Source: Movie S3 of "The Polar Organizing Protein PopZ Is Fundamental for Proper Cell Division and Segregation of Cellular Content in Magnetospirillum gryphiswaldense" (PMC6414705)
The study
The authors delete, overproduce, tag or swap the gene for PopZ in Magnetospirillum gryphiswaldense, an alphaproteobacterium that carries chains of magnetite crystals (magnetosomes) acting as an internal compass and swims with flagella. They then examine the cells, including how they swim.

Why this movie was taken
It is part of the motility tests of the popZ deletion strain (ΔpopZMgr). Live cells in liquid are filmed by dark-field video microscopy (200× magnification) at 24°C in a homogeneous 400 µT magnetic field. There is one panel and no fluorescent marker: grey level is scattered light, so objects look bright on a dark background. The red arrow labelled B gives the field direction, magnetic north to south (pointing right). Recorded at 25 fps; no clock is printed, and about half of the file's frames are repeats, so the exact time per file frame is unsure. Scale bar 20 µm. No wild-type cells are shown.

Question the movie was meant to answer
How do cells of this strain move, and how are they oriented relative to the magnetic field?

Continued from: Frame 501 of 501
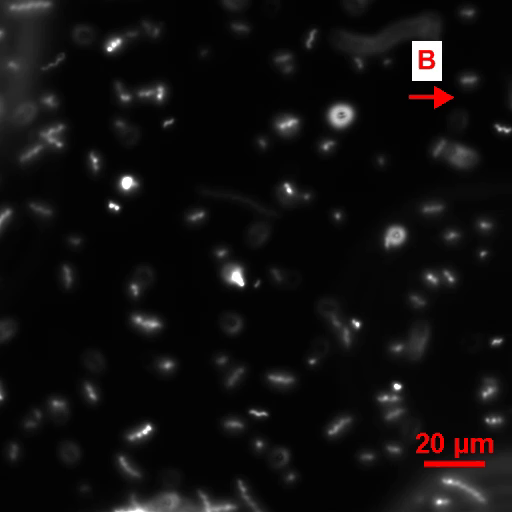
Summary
*M. gryphiswaldense* swims by rotating polar flagella, while its magnetite chain should turn the body passively parallel to B. In these ΔpopZ cells thrust works, but alignment is loose and varies between cells. Times are frame numbers; if successive frames are 1/25 s apart, the fastest cells swim near 50 µm/s.

From frames 1 to 33, cells of about 4–16 µm include swimmers, drifting cells and many that seem stuck. The longest spirillum slides against B until about frame 250, rolling once every seven frames or so. A 14 µm spirillum does the same, near axial and rolling faster, from about 130 to 425. Short cells swim faster, with B, against it and across it, some for more than 100 µm. One covers about 120 µm nearly parallel to B (225–294), another about 115 µm mostly at 60–90° to it (168–258). A slow drift against B carries loose cells up to about 50 µm overall, so it inflates upfield travel but cannot explain crosswise or downfield swimming. A long spirillum drifts mostly 24–38° off B and finally tips out of plane (about 340–467). Several swimmers arc or loop (89–126, 301–335, 363–389, 417–501).

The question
The movie answers partly. Many cells swim by flagella, about equally with and against B (36 and 31 fast track segments); others drift, rock or are fixed. Headings are biased toward the field axis, but weakly: about half of the fast swimming distance lies within 30° of it, where random headings would give a third, and about a fifth lies beyond 60°. Alignment is therefore incomplete, not absent. Track segments can repeat a cell, so these figures are approximate. Even an axial run need not mean a strong moment: one cell swam over 80 µm antiparallel (241–301), then curved off across B. Turns were smooth, and no clear flagellar reversal was found. Wild-type MSR-1 does reverse (PMC4077765), but under other conditions. Reported average wild-type moments (PMC5472611) give an energy of roughly 25–100 times thermal at 400 µT, so heat alone should not misalign a normal cell. Stuck cells cannot be counted as unaligned. Without wild type, zero-field or field-reversal footage, neither magnetic strength nor the effect of losing PopZ can be judged.

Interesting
1. Long cells without obvious constrictions swim steadily (1–425). Division is probably delayed: in the paper's Movie S1, ΔpopZ cells grow into filaments several times longer than wild type. A separate 2–3 µm body drifts through and crosses a beaded cell (118–335); it was not shed there, and calling it a minicell is a guess. Membrane and DNA staining with FtsZ imaging would test it.

2. Neighbouring cells differ in alignment; some wander through the axis (115–137, 173–191) and some circle, one completing at least a full turn (445–501). A full circle requires another torque to exceed the magnetic one, so moments may be weak, perhaps from short or split chains, or surface turning may be strong. Moderately sure of the variation, unsure of its cause. Tracking away from surfaces at several field strengths, with field reversal, then electron microscopy of chains, would separate these.

3. One short cell rocks back and forth from about frame 130 to the end, often tipping end-on, yet wanders only slowly. It may have one working flagellum, two opposed ones, or loose attachment. Low certainty. Flagellar staining with high-speed imaging, plus a paralysed-motor mutant, would test this.

